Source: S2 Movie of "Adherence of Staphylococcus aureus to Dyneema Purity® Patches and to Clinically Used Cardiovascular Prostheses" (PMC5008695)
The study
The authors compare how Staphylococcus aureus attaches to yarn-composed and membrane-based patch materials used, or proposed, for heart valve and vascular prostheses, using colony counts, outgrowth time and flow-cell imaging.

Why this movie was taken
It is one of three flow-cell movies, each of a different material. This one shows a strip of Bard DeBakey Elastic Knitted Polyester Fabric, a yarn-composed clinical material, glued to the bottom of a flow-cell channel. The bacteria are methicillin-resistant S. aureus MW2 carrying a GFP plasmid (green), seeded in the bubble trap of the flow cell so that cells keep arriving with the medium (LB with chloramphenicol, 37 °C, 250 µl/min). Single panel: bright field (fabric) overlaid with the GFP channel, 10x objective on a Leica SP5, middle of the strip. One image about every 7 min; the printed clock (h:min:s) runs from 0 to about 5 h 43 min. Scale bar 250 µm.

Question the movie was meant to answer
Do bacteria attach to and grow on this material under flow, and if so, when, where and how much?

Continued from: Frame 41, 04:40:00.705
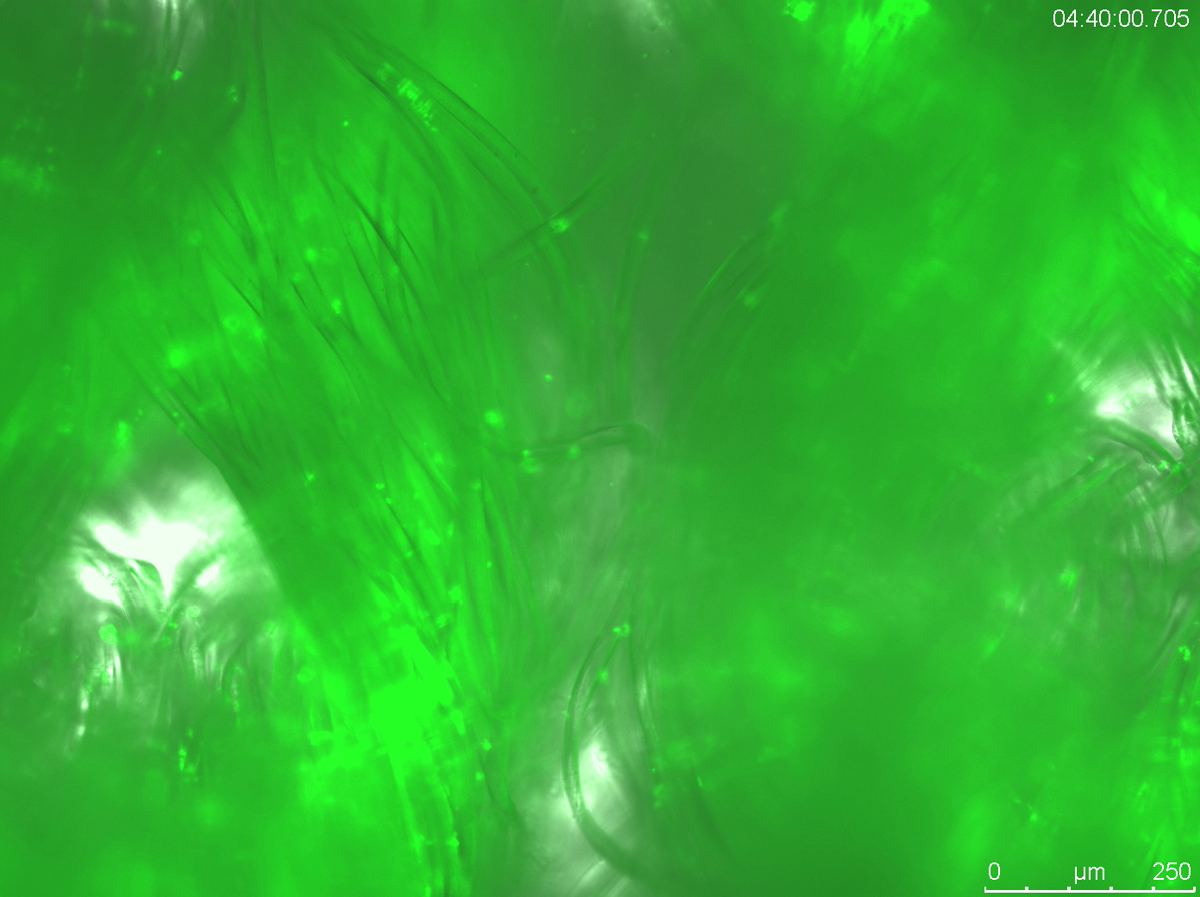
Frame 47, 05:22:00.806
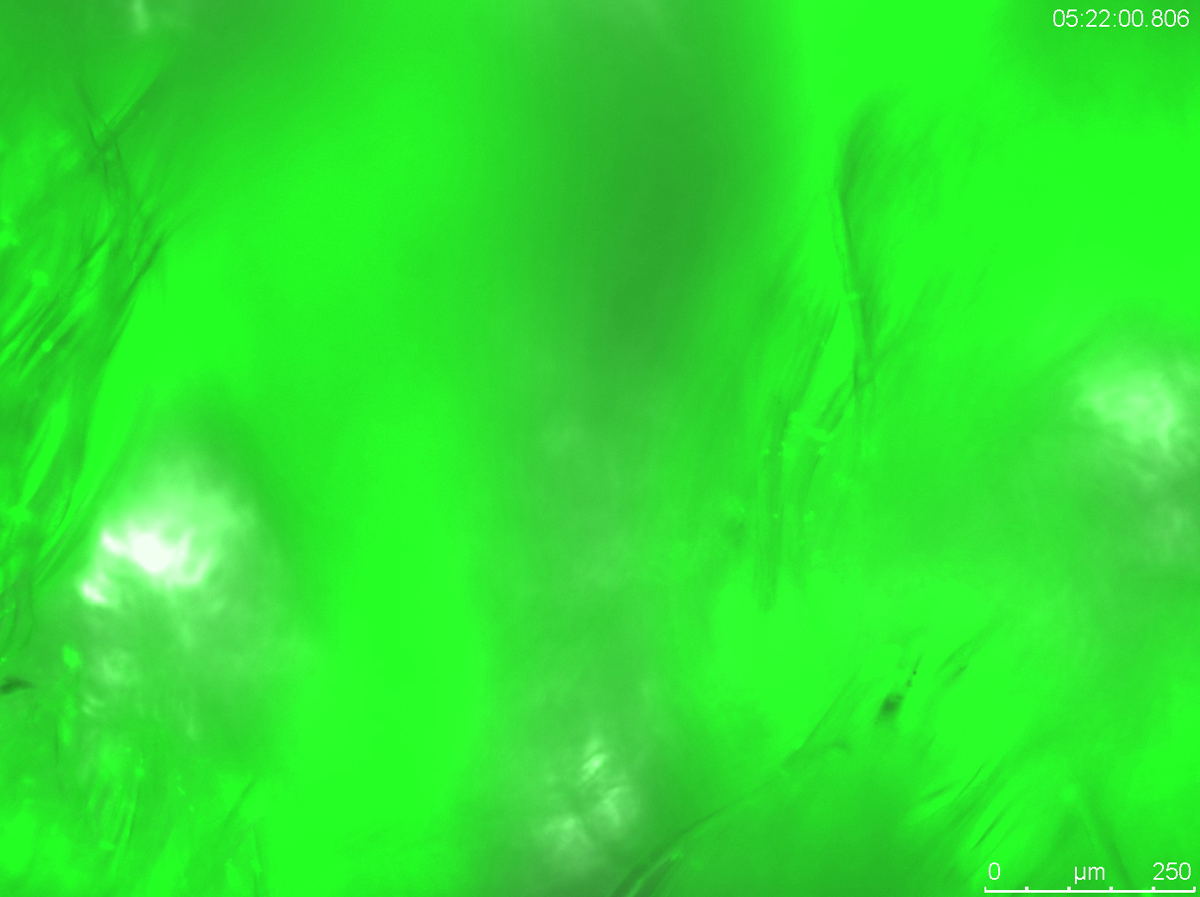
The bacteria keep filling the lower left bundle until 5 h 15 min. Their saturated mass widens along and across the filaments, reaching higher up the yarn, while clusters above the left gap and along the loose filaments at the bundle's inner edge enlarge. The widening looks fast because yarn near the ceiling crosses it. Where GFP can still be read, in the upper central gap, the right bundle and the lower margin, it rises only about 1.3- to 1.4-fold in 35 min, less than the doubling of the previous interval. Net accumulation therefore seems to slow, through slower division, more shedding or a compressed detector response, which cannot be told apart. Loss continues: the long-held cluster on the upper left bundle shrinks to a thin streak by 4 h 47 min while neighbouring clusters do not, so much of it probably detached again.

The abrupt change by 5 h 22 min is mainly a shift in focus: the gaps keep their positions but blur, and different filaments sharpen. Unsaturated areas brighten by only about a fifth, so this is not a growth burst, and vanished clusters need not have detached.

At this new depth, bacteria also appear as clusters on sharp filaments in the right bundle, amid intense GFP. That supports growth through the yarn's thickness. My calling the lower left bundle the main growth site now looks too plane-dependent. The gaps still transmit light and the upper central gap stays dimmer, so bacteria remain concentrated in yarn.

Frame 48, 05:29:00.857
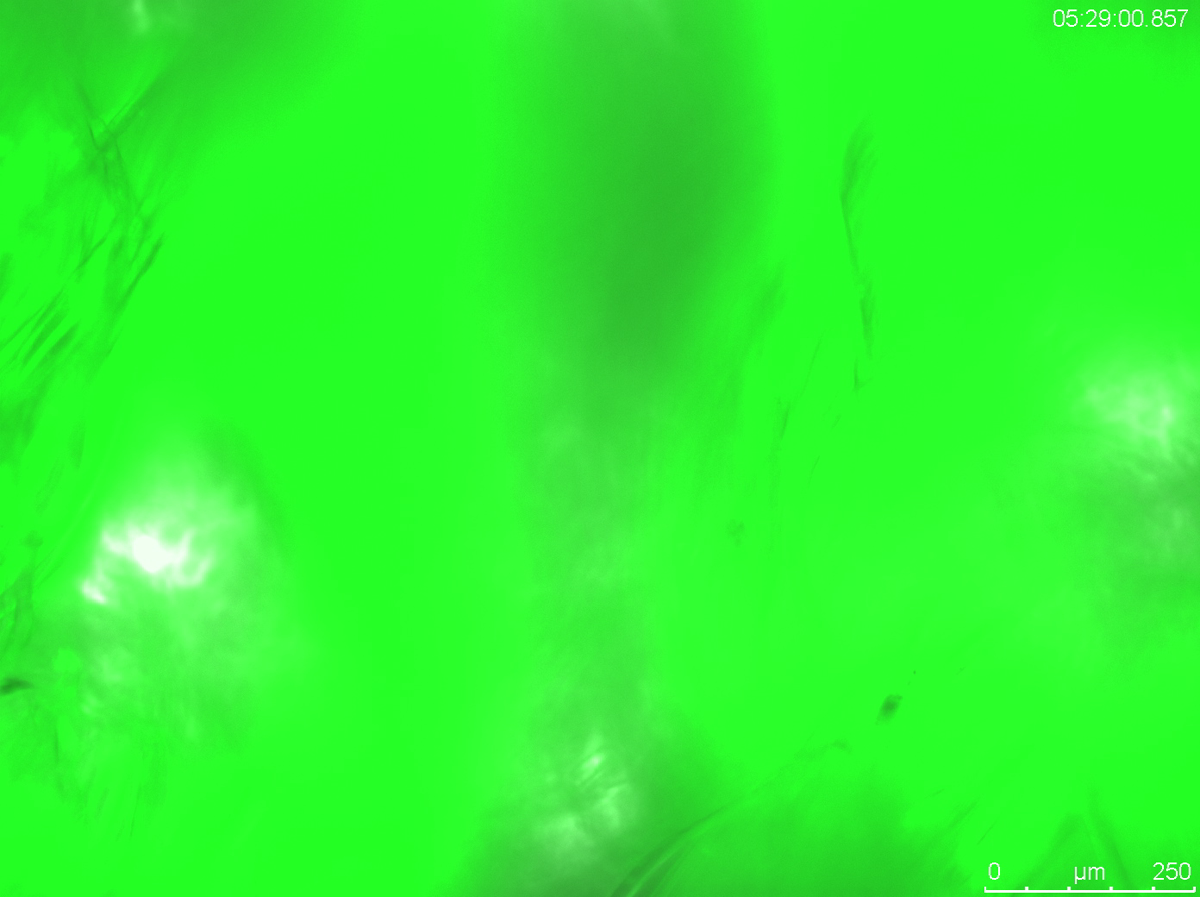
The bacteria are probably still multiplying through both yarn bundles, but GFP has now saturated over about two thirds of the field, so there it no longer reports how much they grow or where. Where GFP is still below the ceiling, in the upper central gap and along the lower edge, it rises by about a fifth to a quarter in 7 min, close to what one doubling every half hour would give. The much larger-looking change between filaments at the left edge and in the right bundle comes from areas already near the ceiling reaching it, so it is not evidence of a burst. A further small focus change could contribute, since filaments soften while bright gaps and much of the fabric's outline keep their positions.

The clusters on the right bundle's filaments are lost in this glow, and those at the lower edge of the left gap blur, so neither loss shows detachment. The upper central gap stays dimmest, which still favours bacteria held in yarn over a uniform suspension. Light still passes through the gaps, so dense biofilm has not visibly blocked them.

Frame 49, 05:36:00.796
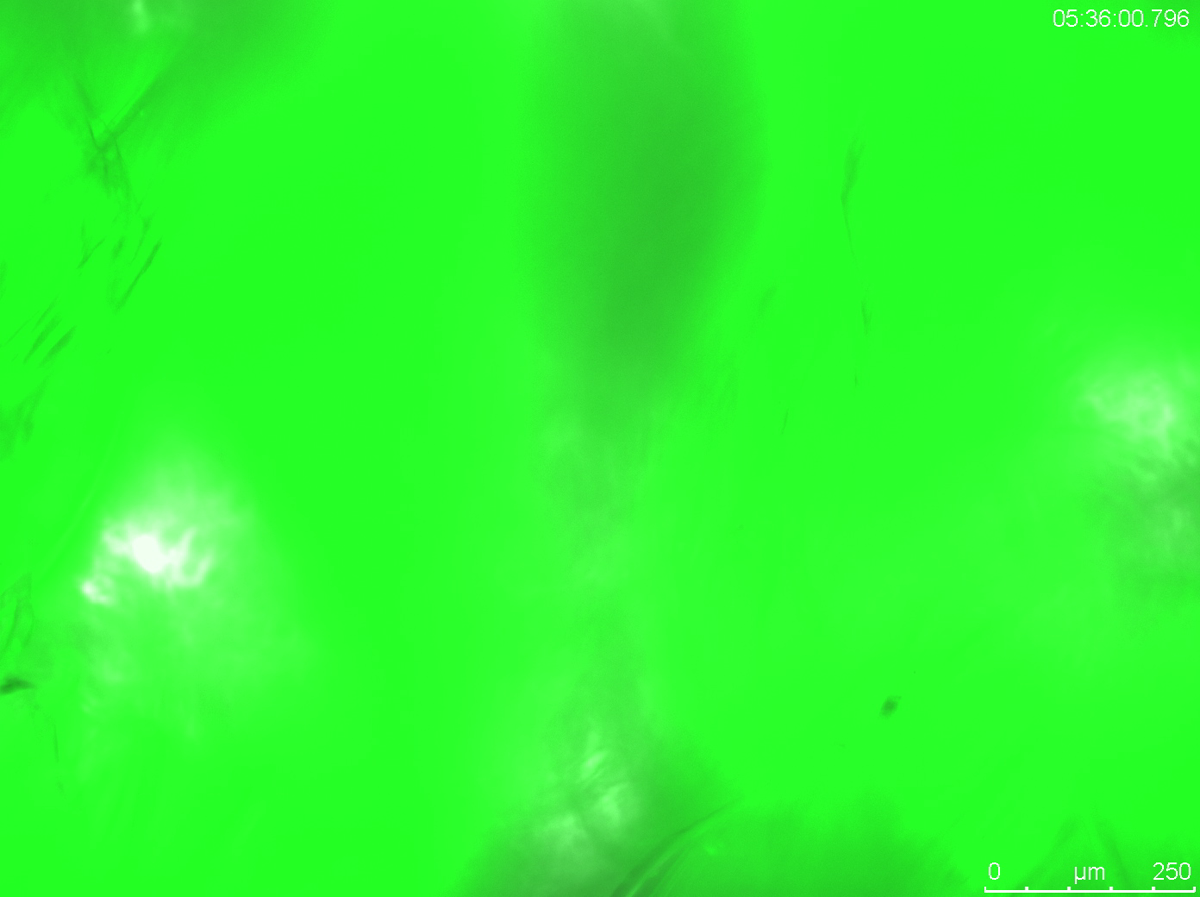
The bacteria are probably still multiplying in the yarn, but what can still be read changes more slowly than in the last interval. GFP saturation creeps further over areas that were just short of the ceiling: the left edge, the lower margin of the left gap and the filaments of the right bundle, which fade into the glow while keeping their positions. The dimmer zones at the upper left and along the lower edge also shrink slightly. Where GFP is below the ceiling it gains only about 8% in 7 min, under half of the fifth expected from one doubling every half hour. Slower growth, more shedding, a detector response flattening near its limit or a small focus drift would each give this, and one interval cannot separate them.

The upper central gap narrows a little from its yarn borders, and its core brightens only by a similar small amount, so a large rise in suspended cells is not visible. The brightest parts of the gaps still transmit light, so no blockage is seen. Within the saturated yarn, further growth, detachment and matrix formation can no longer be followed.

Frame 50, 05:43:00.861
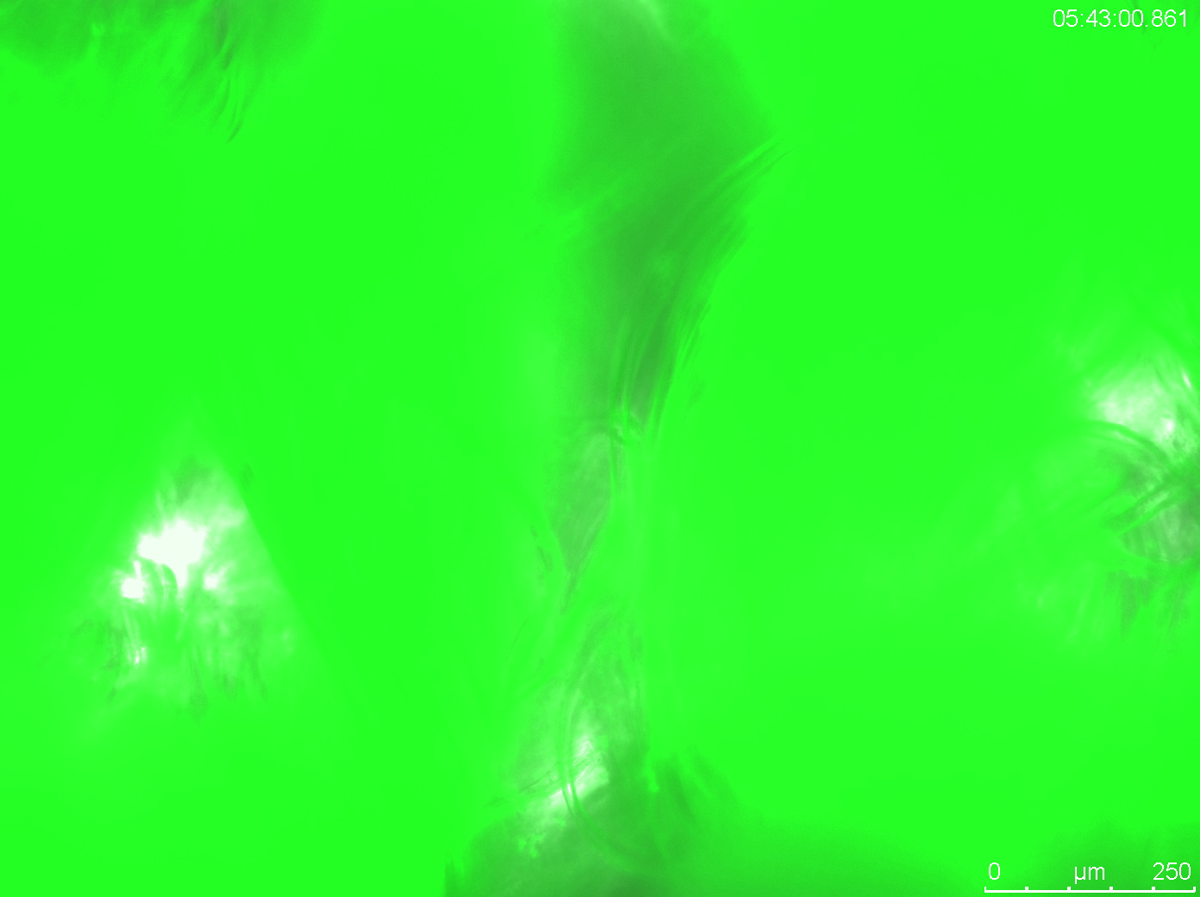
The bacteria remain densely established in the yarn late in the run, but this last change is mainly another focus shift. Filaments bordering the central and left gaps sharpen, while those at the left edge and in the right bundle vanish into the saturated GFP. Seven minutes of division cannot redraw the fabric this way, and the areas still below the ceiling do not brighten overall, so the slight gap narrowing in my last note is weak evidence for growth.

GFP stays saturated over both bundles even as focus changes, consistent with bacteria through much of the yarn's thickness, although out-of-focus light and possible gain changes prevent proof. GFP-bright strands run along filaments at the gap's lower end, probably bacteria coating them. The upper gap stays dimmest and the gaps still transmit light, so no plug is visible.

Overall, some *S. aureus* held on within about an hour, persisting sites brightened from about two hours, and clusters merged by 4 h 26 min, while individual clusters kept losing cells to the flow; final cell numbers are unreadable.

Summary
Flow carries non-motile *S. aureus* to knitted polyester, where cells collide with fibres and either hold on or wash off. Retained cells divide in place while new cells and whole clumps join them. The fabric began with no clear colonies. Most GFP specks in the first 28 min were gone within 7 min, but one kept its position from 28 min, so firm attachment began within the first hour. Several sites were stable from about 1 h 10 min. Persisting sites brightened almost fourfold between 1 h 38 min and 2 h 27 min and about twofold by 3 h 16 min, as expected if attached cells were dividing, with blurred patches suggesting colonies at other depths. GFP then rose by about one doubling every 33 to 38 min until 4 h 40 min, and clusters in the lower left bundle merged by 4 h 26 min. Loss continued: the longest-held site shed about half its signal at 1 h 24 min and about two thirds at 3 h 30 min and 4 h 47 min, while neighbours were spared in the later two. Readable GFP rose more slowly from 4 h 40 min to 5 h 15 min. From 5 h 22 min, focus shifts and saturation hid further growth, although the gaps still transmitted light.

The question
Yes: the bacteria attach to this polyester under flow and accumulate heavily, almost certainly by growth as well as capture. In the companion film of ePTFE, no specks appear and GFP stays level for the whole run, so a bacterial suspension passing by need not produce this signal; fine detail there is poor, and the runs differ. The movie answers the question partly. Whether and when are fairly clear: stable attachment within about an hour, brightening microcolonies at 2 h 27 min, and abundant clusters at 4 h 05 min. Where is partly clear: mainly in and on yarn bundles, with some clusters on loose filaments and less GFP in the upper central gap. Opaque yarn and a single focal plane hide depth and any early deep colonies. How much is not answered: GFP is saturated over about two thirds of the field at 5 h 29 min and more later, and cells cannot be counted. One strip cannot rank materials.

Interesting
1. GFP builds up inside the yarn more than in the upper central gap. The spaces between filaments may trap cells and shelter them from shear, or simply offer more surface. After 4 h 05 min the gap brightens by the same factor as the right yarn, so some of its signal may be light spread from the yarn. I am moderately sure of the pattern, less of the cause. Comparing yarn with flat polyester at several flow rates, with z-stacks and counts per surface area, would separate these.

2. Clusters are lost, and others arrive, as pieces. A light-blocking clump appeared within 7 min at 1 h 10 min and was pushed along the yarn's edge; a cluster beside the lower central gap swung by 10 to 20 µm for 40 min before it was lost; and the longest-held cluster broke down and regrew. *S. aureus* clusters that shed cells and roll downstream are known from other flow work (PMC6637047). I am fairly sure of the movements, less of detachment, since defocus could mimic it. Faster z-stacks, effluent counts and *atl* or wall teichoic acid mutants would test it.

3. The steep rise after 3 h 30 min needs no change in behaviour. Above its starting level, GFP doubles in roughly 53 min before 3 h 16 min and 33 to 38 min from then to 4 h 40 min, within the range of reported *S. aureus* doubling times (22 to 57 min, PMC11465882). Two one-frame jumps, at 3 h 30 min and 4 h 19 min, are faster than division and suggest an optical or detector contribution. Capture and greater GFP per cell cannot be excluded. Switching to sterile medium after seeding, with unsaturated imaging and parallel colony counts, would separate them.

